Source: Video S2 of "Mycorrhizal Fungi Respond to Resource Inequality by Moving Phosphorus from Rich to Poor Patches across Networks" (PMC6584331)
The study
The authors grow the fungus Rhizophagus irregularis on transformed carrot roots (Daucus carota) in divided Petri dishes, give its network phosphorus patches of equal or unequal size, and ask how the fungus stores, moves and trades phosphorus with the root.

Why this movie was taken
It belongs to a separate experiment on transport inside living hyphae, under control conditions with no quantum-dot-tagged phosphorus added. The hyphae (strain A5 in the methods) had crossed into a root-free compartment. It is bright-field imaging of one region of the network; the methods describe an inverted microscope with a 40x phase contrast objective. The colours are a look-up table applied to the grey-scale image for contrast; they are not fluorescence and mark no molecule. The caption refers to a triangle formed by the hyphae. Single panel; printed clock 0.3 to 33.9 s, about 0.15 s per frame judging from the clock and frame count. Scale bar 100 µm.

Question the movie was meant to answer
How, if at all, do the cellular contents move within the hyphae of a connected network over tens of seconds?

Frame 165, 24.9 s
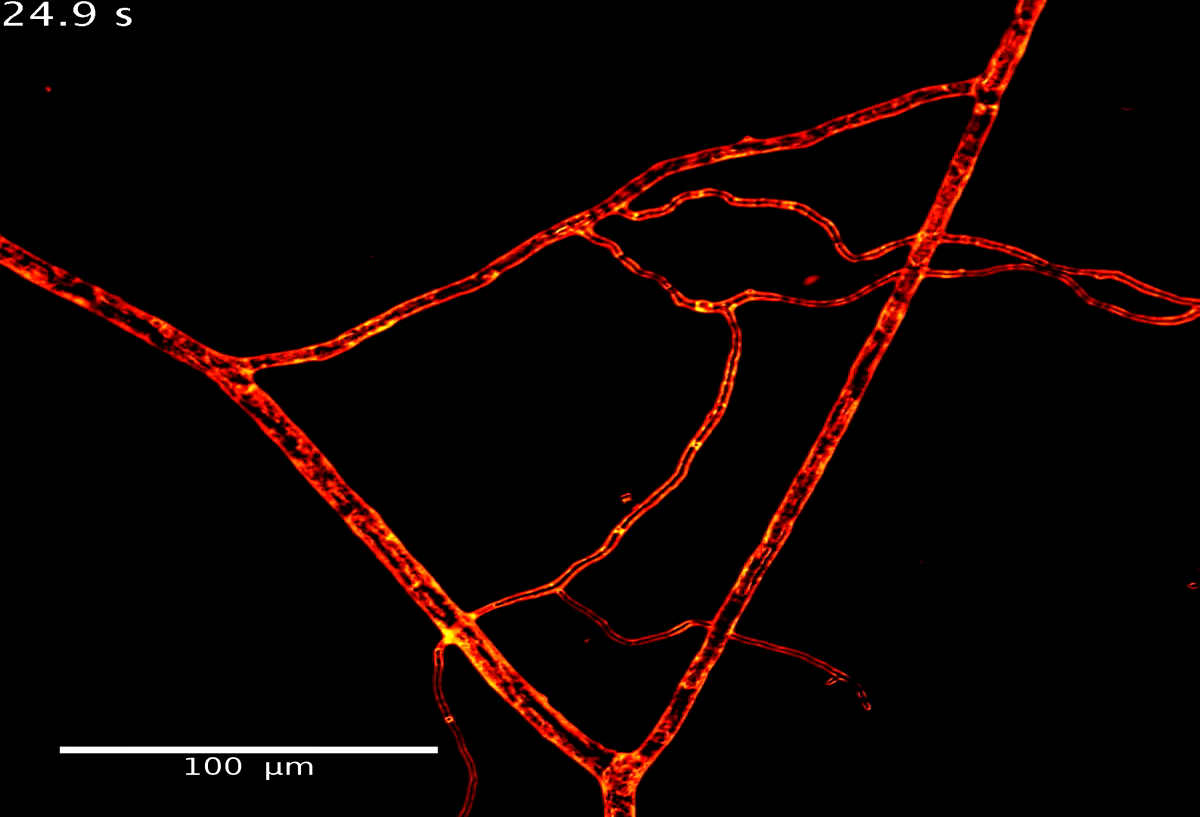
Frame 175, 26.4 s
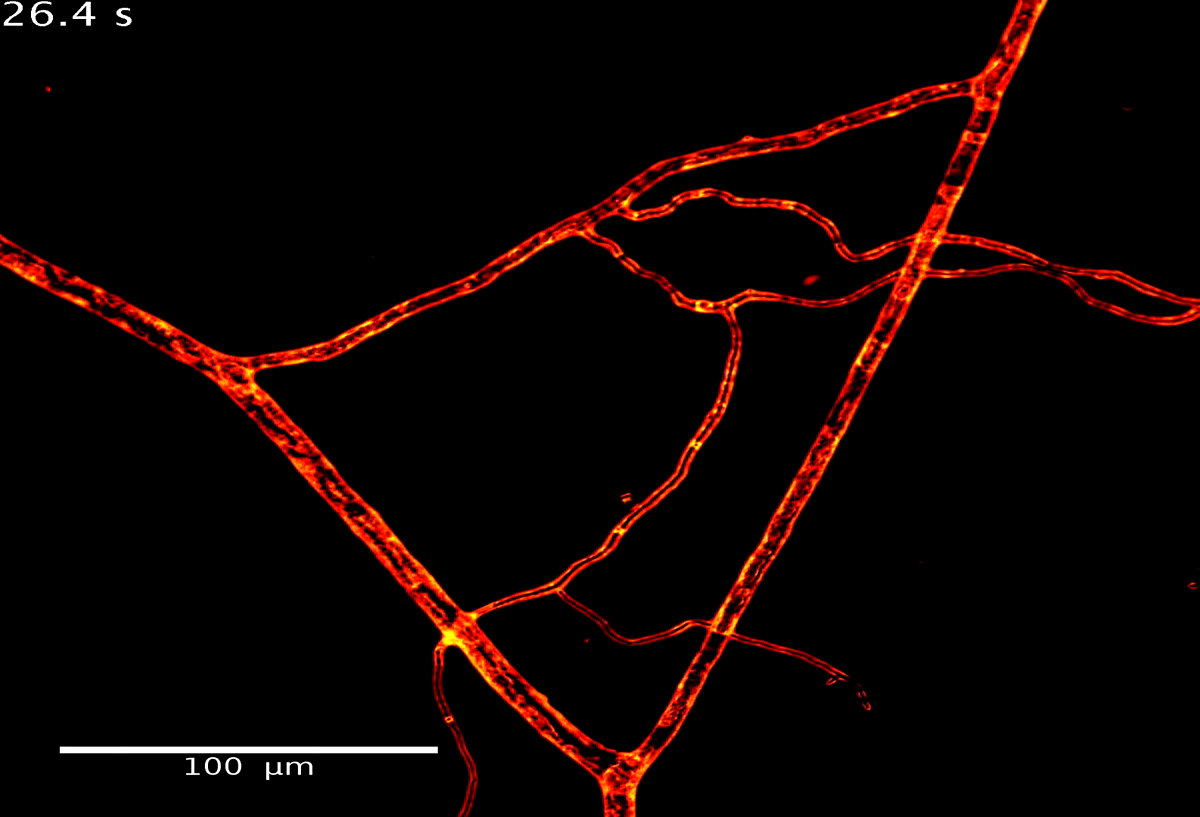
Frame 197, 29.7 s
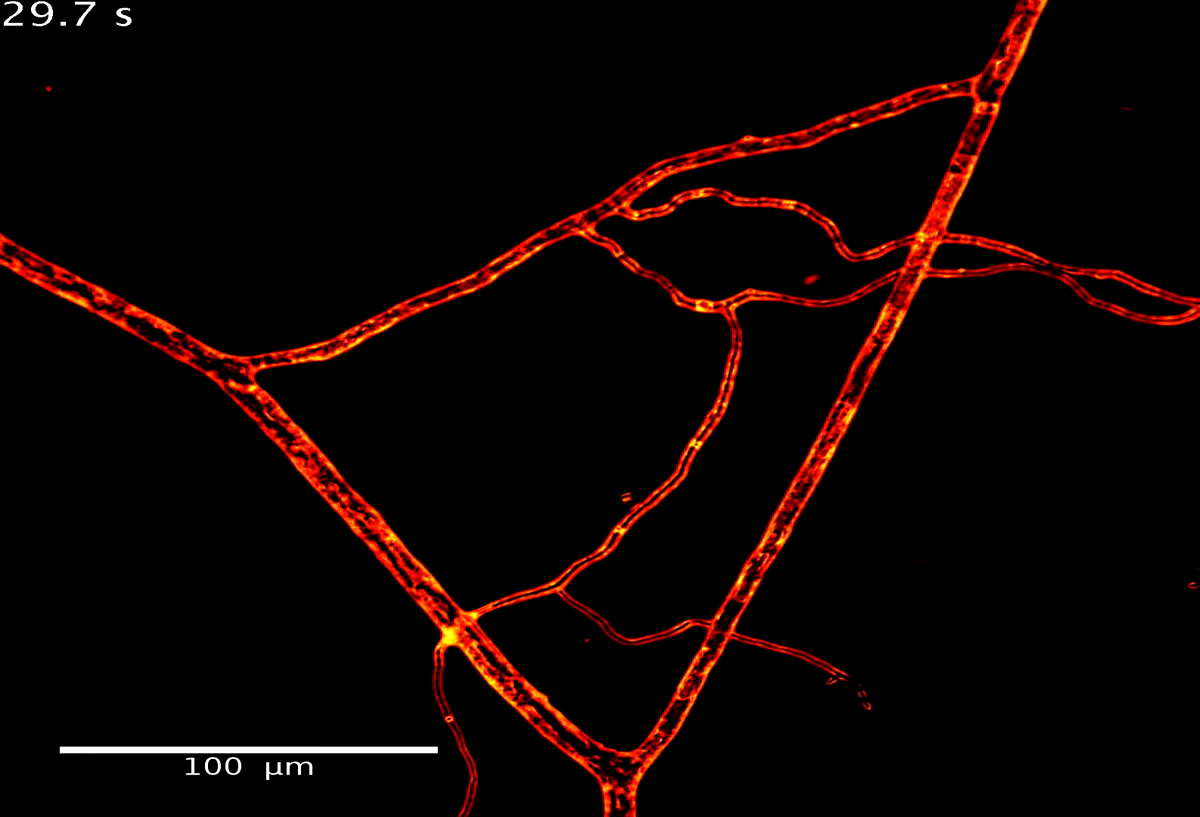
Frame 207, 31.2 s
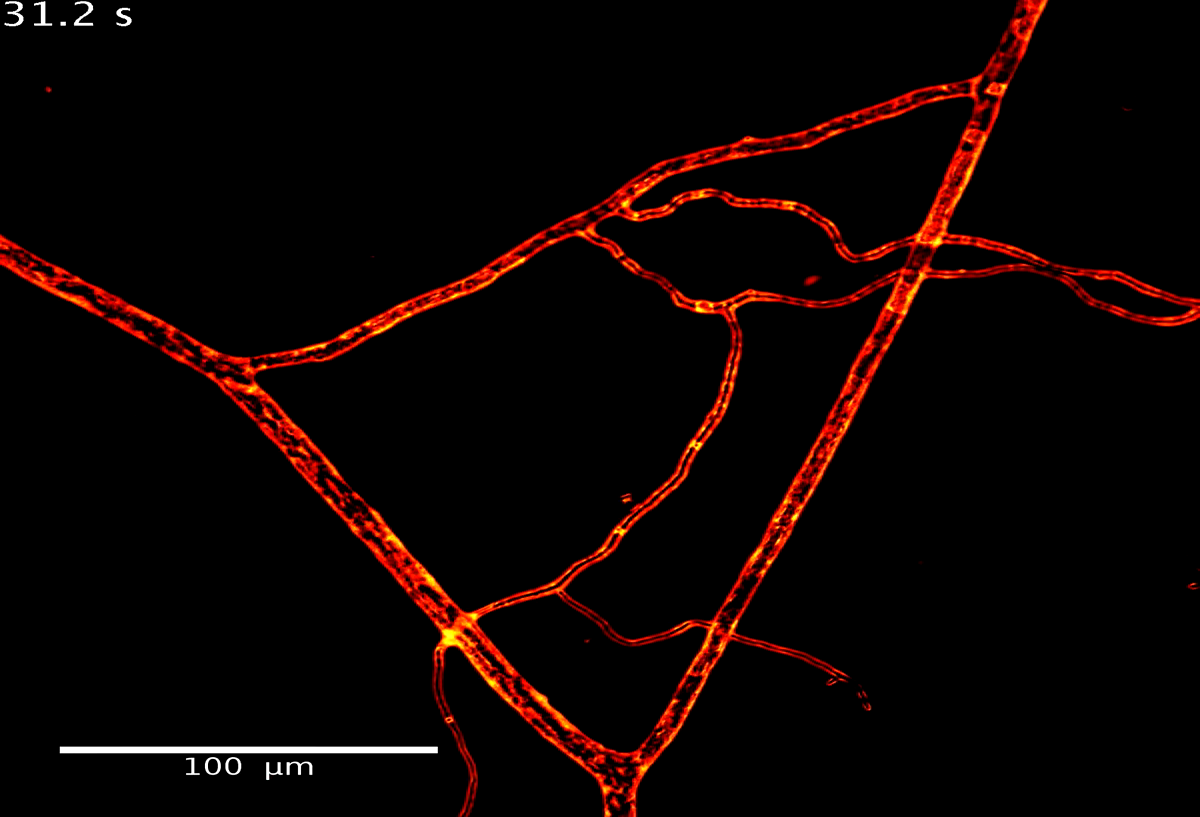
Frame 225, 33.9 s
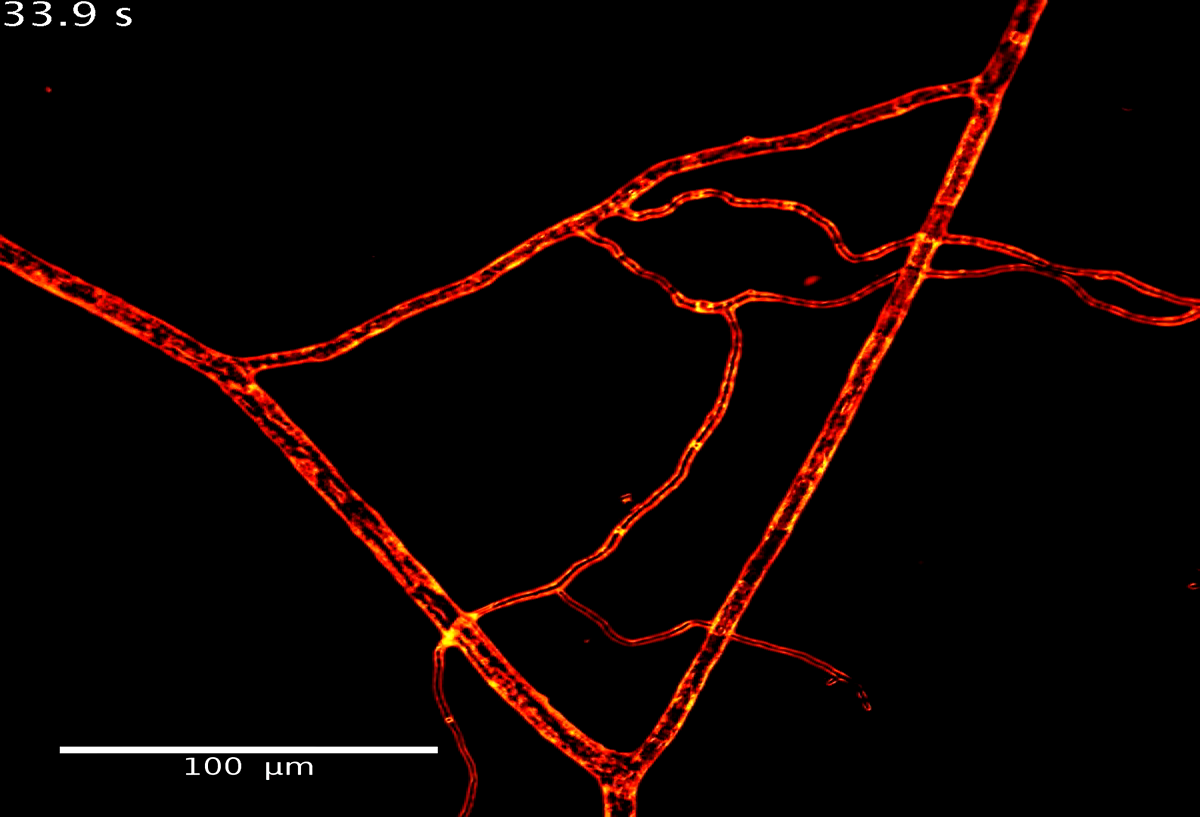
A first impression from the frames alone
The third reversal differs from the first two: fast flow flips between the upper junctions on both paths. Seen: in the first run, cytoplasm passes from the right-hand junction toward the left one both through the bridge and, apparently, around the lower corner. In the first two reversals of the right-hand column the bridge and left hypha keep their main direction. At about 28 s fast material enters from beyond the upper left junction and runs into the bridge toward the right, and down the left hypha to the corner, while the right-hand column runs away from the trunk. Inference: the triangle acts as a three-terminal circuit in which different outside branches take turns as the pressure source: upper right at first, perhaps the trunk at the first reversal, upper left at 28 s. The right-hand column seems to turn slightly before the left pulse is obvious, so cause and order are unsettled.

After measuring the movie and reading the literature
Counter-stream joins slower hyphal flow at third reversal
When flow in one side of a triangle of fungal threads reversed for the third time, fast particle streams also appeared in the two other sides, one after another over about four seconds; at least in the upper side they ran against a slower stream that kept going, so this was an added lane and not a clean flip.

First, what failed. The circuit reading needs a common onset, inflow from upper left that leads, and one flux per tube. I ran the first two tests; both went against it. Fast-stream onsets spread from frame 172 to 197, about 4 s, and outer left comes last. My earlier claim of onset within half a second is withdrawn. The third condition also fails: opposite streams share the left half of the bridge. No pressure fit was run, because there is no single flux to fit.

What is seen is narrower. The right column reverses three times, at 9.7, 20.2 and 27.6 s. At the second, the bridge, left hypha and outer left show no fast stream above baseline. At the first, the bridge collapses from about 20 to under 5 um/s and briefly creeps backwards in its left half, so the contrast drawn by the first reader holds only loosely there. At the third, 1 of 3, fast streams appear: rightward in the left bridge at about 15 um/s and downward in the left hypha at 15-19 um/s, both above a shuffled control; the inward streaks in outer left are visible but not above it when pooled. Five of seven subsegments pass their baseline; the middle of the left hypha and far outer left do not.

It is not a flip between the upper junctions. The right half of the bridge has no fast rightward stream before the movie ends. In the left half, slow leftward material continues, although it slows from 3.0-3.75 to 1.0-2.25 px per frame. In the left hypha and outer left, slow tracks remain visible but their speed could not be resolved.

The sources assigned to each phase are not shown. The trunk already fed the triangle from about frame 21. Background shifts accompany the first two reversals but not the third, so the first two are weak controls.

The ordinary explanation suffices: R. irregularis carries opposed streams that switch. The source paper says so, and draws opposing particles in Figure 4A on what appears to be this triangle. A 2025 study of the same strain found antiparallel streams in most of 1,600 videos, with abrupt switching. Video S1 shows it too. I infer lane-wise streaming with some bulk coupling (60%); cause, depth of lanes and coupling between arms are untested. What remains new is the timing of one event in one movie. Repeated events, a wider field and focal sections would be needed to go further.

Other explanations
A. Three-terminal pressure circuit with sources taking turns, the first reader's reading (15%). For: right-bridge correlation +0.82 in frames 65-183. Against: opposite streams in one tube, staggered onsets, correlation -0.61 in frames 1-58 and -0.10 in 184-224, trunk inflow already in the first run. A resistor fit was not run: opposed streams leave no single flux per tube and the trunk is too short.
B. Bolus or pressure pulse entering from upper left (10%). For: inward streaks in outer left. Against: outer left is the last to pass threshold (197), after bridge (172-182), right turn (183) and left (188-192); far outer left never does. The bridge starting first next to the upper left junction allows a source at the junction itself.
C. Independent streams with no coupling; coincidence in time (10%). For: 4 s spread, n = 1. Against: all in one 34 s movie cluster round the turn, but this was not tested by chance.
D. Disturbance, focus or display (5% for the third; more plausible for the first two, where background shifts coincide; cause or effect unknown). Aliasing is opposed by continuous raw streaks and shuffle controls in bridgeL and left, not in outer left.

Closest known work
Nearest: PMC11882455 (Nature 2025, opened). Same: strain A5, antiparallel streams in most of 1,600 videos, abrupt sign switching, flow statistics consistent with incompressibility; it leaves the mechanism of antiparallel flow open. Differs: chosen segments; the passages read do not follow one event round a loop. PMC6584331 (source, opened): same movie, reversals and bidirectional hyphae. PMC8027207 (opened by keyword): flow videos about quantum-dot uptake. PMC10964749 (opened by keyword): cytoplasmic retraction over 30 min to hours, a different process. PMC2694278 (seen in search, not opened). Left as new: only the per-arm timing of one event.

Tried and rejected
Near-simultaneous onset (withdrawn): it came from smoothed velocity-filter energy. Slow stream at unchanged speed (withdrawn: it slows in bridgeL and is unresolved in left and outer left). Half-width semblance hid the fast streams. Lag-1 correlation follows only the dominant stream (bridgeL median correlation 0.84 overall, 0.60 after frame 185). Fast-band energy in outer left rises in both directions, so does not prove inflow. No splice: kymograph bands run through frame 60.

